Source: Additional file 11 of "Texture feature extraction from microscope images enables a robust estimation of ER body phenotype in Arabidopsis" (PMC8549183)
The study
The authors develop an image-analysis pipeline for confocal micrographs of Arabidopsis thaliana cotyledon epidermis. They use it to measure the shape, texture and movement of ER bodies (structures derived from the endoplasmic reticulum) in wild type and several mutants.

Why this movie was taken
It is one of five movies, one per genotype, made for the movement analysis. This one is the meb2-1 mutant, which lacks a functional MEB2, an ER body membrane protein. Plants express ER-targeted GFP; cell walls are stained with propidium iodide. It is a processed movie: each z-stack is merged into one plane by maximum contrast projection. Red is cell walls, green is ER bodies at the current time point, and blue is ER bodies at time 0, so green and blue together look cyan. Single panel, 10 frames. The related figure shows time-lapse images over 10 s, but the frame interval of this file is not stated. No clock or scale bar is visible.

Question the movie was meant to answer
Do ER bodies in meb2-1 cells change position over time relative to time 0, and if so by how much?

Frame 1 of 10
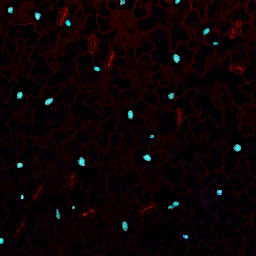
This is the living epidermis of an Arabidopsis cotyledon: interlocking, lobed pavement cells, outlined by propidium iodide in their walls, with stomata scattered among them as paired guard cells. Each pavement cell contains a thin layer of cytoplasm pressed around a large vacuole. The ER runs through this layer, and ER bodies are swellings of it that, in other work, store β-glucosidases in bulk. When herbivores break the cell, these enzymes meet glucosinolates from the vacuole and release toxic products [PMC6959254]. MEB2 sits in the ER body membrane and is probably a metal transporter; plants lacking both MEB1 and MEB2 were reported to form ER bodies of normal number and shape [PMC3947992].

These meb2-1 cells do contain compact, GFP-filled bodies, but they are few, about 26 in the field, mostly single, and oval to rounded. Published ER bodies are slender rods about ten times longer than wide, and the wild-type movie of this set shows many more, much smaller, spindle-like bodies. I am assuming the large ones here are ER bodies too. The finer ER network is not resolved, so continuity with it cannot be judged.

In other work actin and myosin drive most ER movement [PMC4033215], and the experiment asks how far the bodies are carried here. For now the current and time-0 signals coincide on essentially every body, so this frame fixes starting positions and says nothing yet about mobility.

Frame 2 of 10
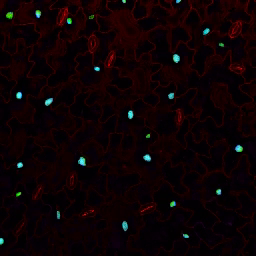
ER bodies in these meb2-1 cells are mobile, but unevenly so. The walls and stomata hold still while bodies shift in different directions, so the movement is inside the cells and not specimen drift. One larger body near a corner of the field has travelled about its own length, and several small ones have left their starting sites completely, now carrying current signal without time-0 overlap. Others have only shifted at one edge, and many, including most of the large ones, have stayed put.

This patchiness fits actin–myosin streaming, which probably carries bodies lying in active cytoplasmic strands and leaves others in quieter cortex; larger bodies may also meet more drag. A close pair beside a stoma now appears as one body, through overlap, fusion or the smaller one's departure. One small body has vanished and another has appeared elsewhere, perhaps by moving in depth. Vacated sites keep little visible time-0 signal, so overlap alone understates displacement.

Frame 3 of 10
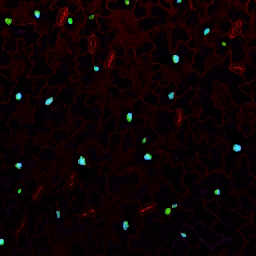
The meb2-1 bodies keep moving by short, individual steps, and displacement from time 0 does not simply accumulate. The large body near the corner has moved on again, by a little less than its own length, and a small body in mid-field has gone about as far. One beside the far margin, partly off its starting site before, now overlaps it almost completely. That reversal, between still walls, suggests jostling or back-and-forth transport rather than steady one-way flow.

Near a lower stoma, what looked like one body is now two: a larger one entirely off time-0 signal and a smaller one partly on it. Two overlapping bodies probably separated, though fission or arrival of a second body from another depth is possible. Most other large bodies barely shift, so losing MEB2 does not stop movement, which probably still depends on local actin–myosin activity. Comparison with wild type is needed to tell whether it is altered.

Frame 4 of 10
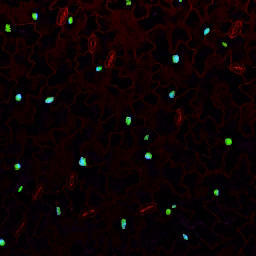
The meb2-1 cells can set a large, apparently parked ER body moving abruptly. The big one near the far margin, which had settled back over its starting site, has now jumped more than its own length and lost all time-0 overlap, while the nearby walls and stoma held still. This weakens my suggestion that large bodies move less because of drag. Engagement with an active actin–myosin strand or local streaming probably matters more, though actin is not labelled.

Elsewhere the steps are smaller and differ in direction: the corner body moves on by almost its own length, and several others slide partly off their starting sites, while a few large ones still barely move. The pair near the lower stoma stays separate with little shift, supporting two distinct bodies. One small body near an upper stoma is gone, perhaps carried out of the imaged depth. Motility here looks intermittent, with pauses and bursts, so a body's stillness over one interval does not mean it is anchored.

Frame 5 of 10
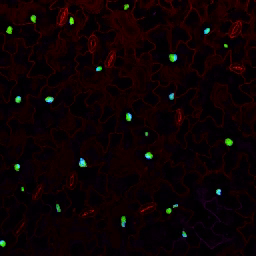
The bodies in these meb2-1 cells continue to start, stop and reverse independently. The large body near the far margin, which had just jumped, now barely moves, so its burst was followed by a pause at a new site. Another large body that had stayed almost on its starting site has now slid about a third of its width sideways. This again argues against size alone holding bodies in place.

Two others return toward their starting positions: one in mid-field steps back by roughly half its length, and one in the lower far part of the field regains nearly full time-0 overlap. Near the opposite upper corner, bodies move further off their starting sites. With the walls still, this mixture probably reflects brief pulls from local actin–myosin activity, or tugging by the moving ER network, though neither is resolved. Because bodies can backtrack, time-0 overlap measures net displacement, not the distance travelled.

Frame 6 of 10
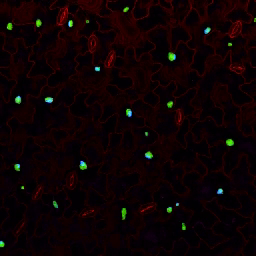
Transport in these meb2-1 cells again comes in bursts at scattered sites. A body near the mid-field stoma, previously overlapping its starting site, has moved about its own length toward that stoma. Two elongated bodies in lower cells have also shifted far enough to lose their time-0 overlap, while the walls and guard cells stay still. Yet the large body that jumped earlier near the far margin remains almost parked.

Smaller movements also differ between cells. The large body beside a lower-left stoma slides partly off its starting site, whereas one beside an upper stoma moves back onto its own. The close pair near the lower stoma shifts slightly the same way, perhaps because shared streaming carries both. Two small bodies come into view, one at the field edge, which probably reflects lateral or depth movement rather than new formation.

Intermittent actin–myosin transport remains the likeliest driver. MEB2 is clearly not required for motility, but wild type is needed to judge whether its loss changes the rate.

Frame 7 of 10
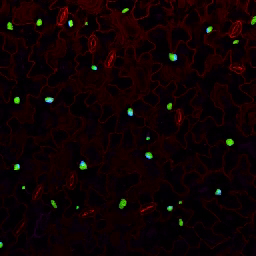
Transport in these meb2-1 cells continues as separate bursts and pauses. The elongated body left of the lower stoma makes the largest clear move, travelling nearly its own length while becoming shorter and broader. It may have turned or relaxed after being stretched by traction, although movement during z-stack acquisition could also distort its outline. A small body between two upper-right stomata covers about two-thirds of that distance, a little more than its own length, while the large one that jumped earlier near the far margin stays parked.

The close pair near the lower stoma weakens my shared-streaming idea, because the smaller body moves away and the gap widens. Their time-0 overlap misleads here: the larger body is gaining overlap with the site where the smaller one began, and the smaller one is leaving the larger one's site, so neither change is a return. The oval body in the centre of the field shifts only slightly and still covers about two-thirds of its starting signal, while others slide off theirs.

With walls fixed, local actin–myosin pulls or ER tugging remain likely drivers. A body newly visible near a lower-left stoma, and another entering further at the field edge, probably reflect transport rather than formation.

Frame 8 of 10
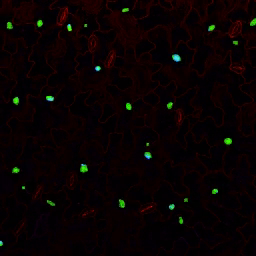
Bodies in these meb2-1 cells both escape their starting sites and return to them in the same interval. The oval body in the centre of the field moves about two-thirds of its length and loses its time-0 overlap, and a small body below it travels more than its own length toward a larger neighbour that barely shifts. Meanwhile the large body in the upper field and a smaller one below an upper stoma slide back almost completely onto their starting sites.

Such returns hint at local confinement, perhaps because the ER network tethers bodies while actin–myosin pulls on them, but bidirectional transport could look the same. The elongated body among the lower-left stomata swings to a shallower angle with modest displacement, consistent with off-centre traction or local flow.

The pair near the lower stoma separates further, mainly because its smaller member moves away, which supports independent transport. Another small body near a lower stoma disappears, probably into another depth.

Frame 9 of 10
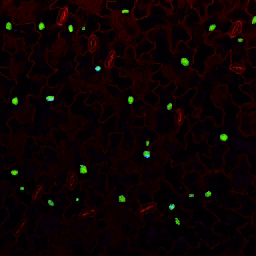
The large bodies in these meb2-1 cells make some of the clearest moves of this interval. The one in the upper field, which had just returned to its starting site, shifts by about its own length and loses all time-0 overlap. That weakens my hint of confinement: if the ER tethers this body, the tether is loose or short-lived. The large body near the far margin, almost parked since its earlier jump, moves again by most of its width and along nearly the same heading as that jump. Its pause was therefore not permanent anchoring, and one explanation is that it stayed by the same actin track or flow path.

The central oval body continues away from its starting site, and another in the lower far part of the field loses its last time-0 overlap. Yet several bodies elsewhere barely move, which fits local, intermittent actin–myosin engagement rather than tissue drift, since walls and guard cells remain fixed. A small body appears between two lower-left stomata, probably arriving from another depth.

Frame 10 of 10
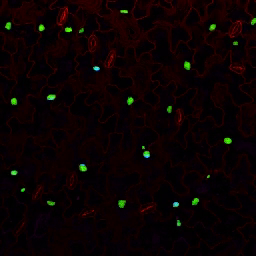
ER bodies in these meb2-1 cells are still moving as the movie ends, with the boldest change in the lower far part of the field. There, a small and a medium body have given way to one two-lobed body, and a small one appears further up. The two probably came together, by contact or overlap in projection rather than proven fusion. The small body could be a new arrival from another depth, but the interval is too coarse to assign identities.

Nearby, a body returns almost wholly to its starting site. The large body in the upper field moves on by more than half its width, whereas the one near the far margin moves by about three-quarters of its width and reverses, undoing most of its last step. The small body between the two lower-left stomata, newly seen last time, is already gone, supporting brief passage through the imaged depth.

Walls stay fixed, so intermittent actin–myosin transport remains likeliest. Across the movie, many bodies end off their time-0 sites, often by about a body length or more, while a few overlap them. MEB2 is thus dispensable for movement; any change in rate needs wild type.

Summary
In these cotyledon pavement cells, GFP-filled ER bodies lie in the thin cytoplasm around the vacuole. In other work, actin and myosin drive most ER movement [PMC4033215], so they probably carry these bodies, although actin is not labelled here. The frame interval is not stated, so times are frame numbers.

Bodies start on their reference sites (frame 1). By frame 3 several small ones and the large one near an upper corner have left, while most large ones still overlap their sites, and about 60% of the body area still lies on time-0 positions. By frame 6 this is about 30%, and the large far-margin body, which jumped at frame 4, has nearly paused. By frame 10 it is about 10%, and only two bodies keep strong overlap.

Individual steps pause and reverse, but over the whole movie net displacement grows for most bodies; a typical path is about twice its net displacement. Neighbours move in different directions while walls and guard cells stay fixed, so transport is local and intracellular. Bodies that appear or vanish probably change depth.

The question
Yes, ER bodies in meb2-1 cells change position. Between frames 1 and 10, most traceable bodies end about one to two and a half of their own lengths away, with a median near one and a half. A small body between two upper stomata ends almost four lengths away, mostly by frame 8. A few shift less than a length, and one below an upper stoma ends almost exactly where it began. Overlap cannot give these distances by itself: it is lost after one body length, and a body can cross a neighbour's old site.

The movie answers clearly whether they move, but only partly by how much, since scale, interval and depth are missing. Set beside the companion movies, these bodies make shorter steps: about 70% have a body within less than half their length in the next frame, after correcting for chance, against about a third in the wild-type movie at the same distance and half in meb1-1 meb2-1. Wild-type bodies are much smaller and harder to follow, each genotype has one field, and equal intervals are assumed. So slower movement here is likely, but MEB2 loss is not shown to be its cause.

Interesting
First, the bodies are unusually few and large: about 26, oval to round, against well over 100 small spindles in the wild-type field at similar magnification. Losing MEB2 alone is a doubtful cause. The meb1-1 meb2-1 movie also lacks MEB2, yet has about 140 mostly small bodies, and earlier work found the double mutant's ER bodies normal in number and shape [PMC3947992]. Sample variation, seedling state or a mix-up of lines or files could contribute; GFP around nuclei is another, less likely, identity. I am confident of the contrast, not the cause. More seedlings, genotyping, a MEB2 rescue and an ER body protein marker would test it.

Second, some bodies travel persistently while others wander or stay. The small upper-stoma body keeps one direction through frames 1, 3, 6 and 8, whereas the one below another upper stoma hardly leaves its place. Size may contribute: the smallest bodies here are refound nearby less often than the rest, through faster movement or poorer detection. Actin tracks or ER tethering could also differ. Faster imaging with labelled actin, latrunculin or myosin mutants would separate these.

Third, bodies reorient and change outline. The elongated body among the lower-left stomata turns from nearly upright to nearly horizontal, and another is narrow at frame 6 but squat by frame 8. Off-centre pulling or a deformable body could explain this. Rotation is fairly certain; deformation is not, because of projection. Fast volumetric imaging would separate them.

